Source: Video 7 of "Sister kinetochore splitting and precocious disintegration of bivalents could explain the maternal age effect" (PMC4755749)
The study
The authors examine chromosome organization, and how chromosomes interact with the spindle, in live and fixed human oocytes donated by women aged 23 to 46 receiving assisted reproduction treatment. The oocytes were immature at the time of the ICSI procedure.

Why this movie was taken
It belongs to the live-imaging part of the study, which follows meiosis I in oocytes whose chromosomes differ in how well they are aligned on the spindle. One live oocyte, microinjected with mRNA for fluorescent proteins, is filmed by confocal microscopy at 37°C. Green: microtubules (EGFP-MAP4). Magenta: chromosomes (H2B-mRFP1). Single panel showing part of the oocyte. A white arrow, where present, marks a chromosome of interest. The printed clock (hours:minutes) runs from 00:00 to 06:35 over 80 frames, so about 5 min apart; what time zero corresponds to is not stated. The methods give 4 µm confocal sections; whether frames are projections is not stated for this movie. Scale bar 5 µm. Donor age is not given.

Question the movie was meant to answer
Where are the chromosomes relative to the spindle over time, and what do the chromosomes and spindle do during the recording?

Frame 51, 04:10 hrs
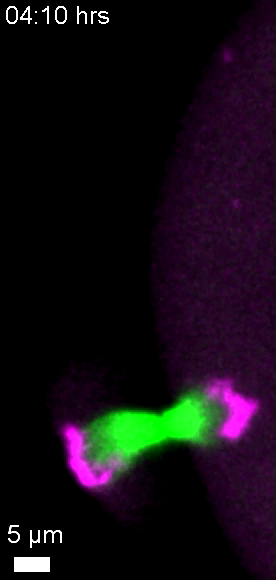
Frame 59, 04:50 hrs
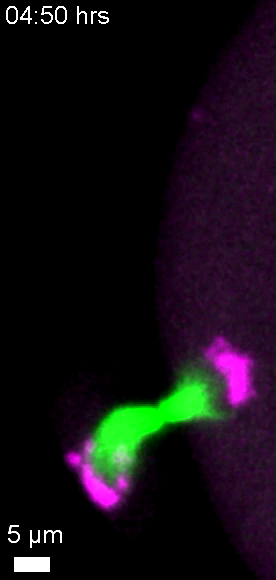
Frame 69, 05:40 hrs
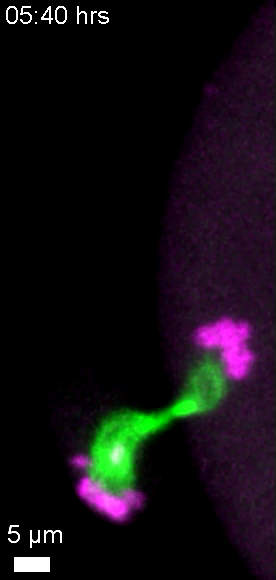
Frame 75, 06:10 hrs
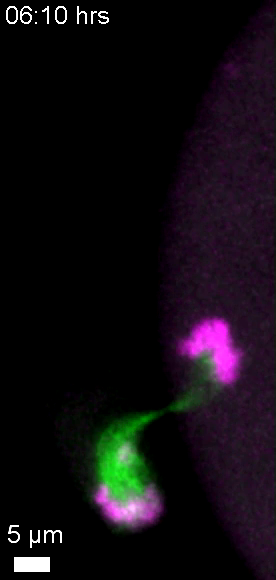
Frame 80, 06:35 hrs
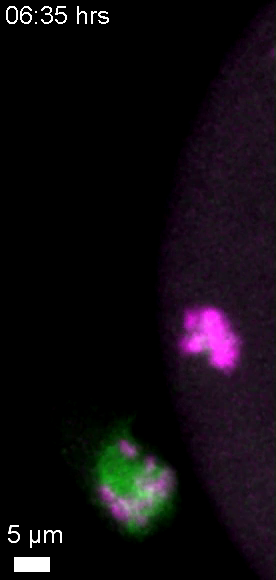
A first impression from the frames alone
The two halves of one spindle are dismantled on different schedules, before the link visibly breaks. Seen: EGFP-MAP4 on the oocyte side dims from about 05:15, becomes a pale oval by 05:35, and is gone by 06:30. The polar-body half keeps a dense array that rounds into a disordered mass by 06:35. The difference begins about an hour before the microtubule link is interrupted (about 06:15), while a strand still joins the halves. Inference: the cytoplasms may already differ in microtubule regulation although the bridge is open to microtubules, or the packed stalk may block mixing. The polar body may instead be building its own microtubule array, because its mass reorganizes rather than just fading.

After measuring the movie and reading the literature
Egg side of dividing spindle dissolves first
In one human egg cell followed to the end, the egg's half of the shared spindle fades three to four times faster than the half in the newly pushed-out polar body, and this begins while a microtubule strand still joins them; a second egg shows the start of the same trend before its film ends.

At the end of meiosis I in a human oocyte, one spindle lies partly in the egg and partly in the new polar body. The cause of what follows is untested: no mixing assay, cell-cycle reporter or z-stack is available. What can be tested is whether the two halves disappear at different rates.

They do, in the one oocyte filmed to the end. When almost no pixels are saturated and both sides are treated alike, the egg half has a half-life of 18-22 min and the polar-body half 71-78 min, whatever split position or threshold is used. Egg-side loss starts around 05:10 and is fast from 05:35, whereas the strand is visibly interrupted at 06:15. The first reader's timing was right. An earlier fall in the ratio comes mostly from the polar-body half growing, and saturation limits what can be said before 05:35.

Egg chromosomes stay equally bright, and egg cytoplasm gains green, so drift and bleaching do not explain the loss. In Video 8, the only other live movie, the egg side falls 38% in 50 min while the polar-body side does not, with the link present. That film ends before egg-side loss is complete and its polar-body side is partly saturated. So the early trend is 2 of 2 oocytes and the full course 1 of 1, all with misaligned chromosomes. No normally aligned oocyte could be checked.

Two details need narrowing. The polar-body array also decays, by about 40%. And egg-side signal does not vanish: MAP4 on egg chromosomes doubles after 05:20 and remains. It may be the first meiosis II array, which is inference.

The plain explanation is geometry: subunits freed in the egg are diluted, those in the polar body are not, and a packed stalk slows exchange. One weak measurement speaks against it, because visible polar-body cytoplasm holds little free green before 05:15. Separate regulation, or a polar-body array of its own, remain possible; rounding could equally be passive collapse.

The source paper uses these movies for anaphase despite misalignment. Its text and Figure 6, its supplement and Figure 7 do not report this. The nearest paper opened, PMC6789129, describes spindle decomposition and polar-body microtubules in human oocytes without comparing rates. Mouse work shows a different, earlier asymmetry, with more growing microtubules on the egg side. The 2015 live-imaging study was not opened. This is a real but modest finding, resting on very few cells.

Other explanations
1. Different cell-cycle or microtubule regulation in the two cytoplasms before closure (about 25%). For: loss starts before the strand visibly breaks; in mouse a midbody cap bounds nascent translation between egg and PB before abscission (PMC10654508); the PB free-green result does not favour dilution. Against: no reporter or mixing test; the visible break of microtubules is not the time of cytoplasmic closure, which may be earlier.
2. PB builds its own array while the old one decays (about 15%, may coexist). For: mass rounds, chromosomes scatter and become embedded; PB signal rises 04:45-05:15. Against: PB signal only falls afterwards; passive collapse after the strand snaps looks the same.
3. Depth or tilt: oocyte half leaves the imaged depth (about 5%). For: 4 µm sections, projection unstated, chromosomes shift near frames 66-68. Against: oocyte H2B stays bright, residual strand remains traceable, Video 8 agrees.
4. Saturation or bleaching (under 5% for the late difference). Frames 75-78 are nearly unsaturated and still differ 3-4 fold. Saturation does limit the onset estimate in Video 7 and all of Video 8.
5. Microtubules moved through the bridge into the PB. For: PB gains about as much as oocyte loses between 04:45 and 05:15. Against: saturation and bending make this unreliable; after 05:15 both fall; in Video 8 the gain (23k) does not match the loss (64k).
6. Unequal starting size (ratio about 0.65). It cannot alone give a 3-4 fold difference in half-life, but a smaller array may vanish sooner.

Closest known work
NEAREST: PMC6789129 (opened, passages). Human oocytes: spindle decomposition and reassembly in prometaphase II, microtubules projecting toward the polar body, actin and microtubules inside it. Same: MI array is lost before MII and the PB contains microtubules. Left as new: that the oocyte half is lost faster than the PB half, starting while the strand is intact.
PMC10654508 (opened, passages): mouse telophase I midzone differs on the two sides, and a cap bounds nascent translation before abscission. Differs: EB3 is more abundant on the EGG side, at an earlier stage; no disassembly timing.
PMC6439061 (opened, passages): human telophase I oocytes with a birefringent bridge; temporary spindle absence after extrusion. No side-to-side comparison.
PMC6168559, PMC3179692, PMC7760350 (opened, passages): mouse and ascidian polar bodies; no side-specific disassembly found in the passages.
Not opened: Holubcova et al. 2015, the cited live-imaging study of human oocytes; it could contain movies showing this.

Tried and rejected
Total green cannot separate halves. Automatic split failed at frames 48, 49, 54, 59 and for Video 8 frames 16-18 (no waist); dropped. My first half-lives (20 vs 95 min) used unequal thresholds and partly saturated frames; replaced by frames 75-78 with equal treatment. My first onset of 04:50 was withdrawn because the early ratio change comes mainly from PB growth. PB free-cytoplasm green: late region shrinks onto the spindle edge, so the late rise is discarded; the early low values are kept as weak evidence against dilution. Bleed-through rejected: blue about 189-191 at both 05:15 and 05:55 while green goes 21 to 43. Ten searches found no report of unequal disassembly.

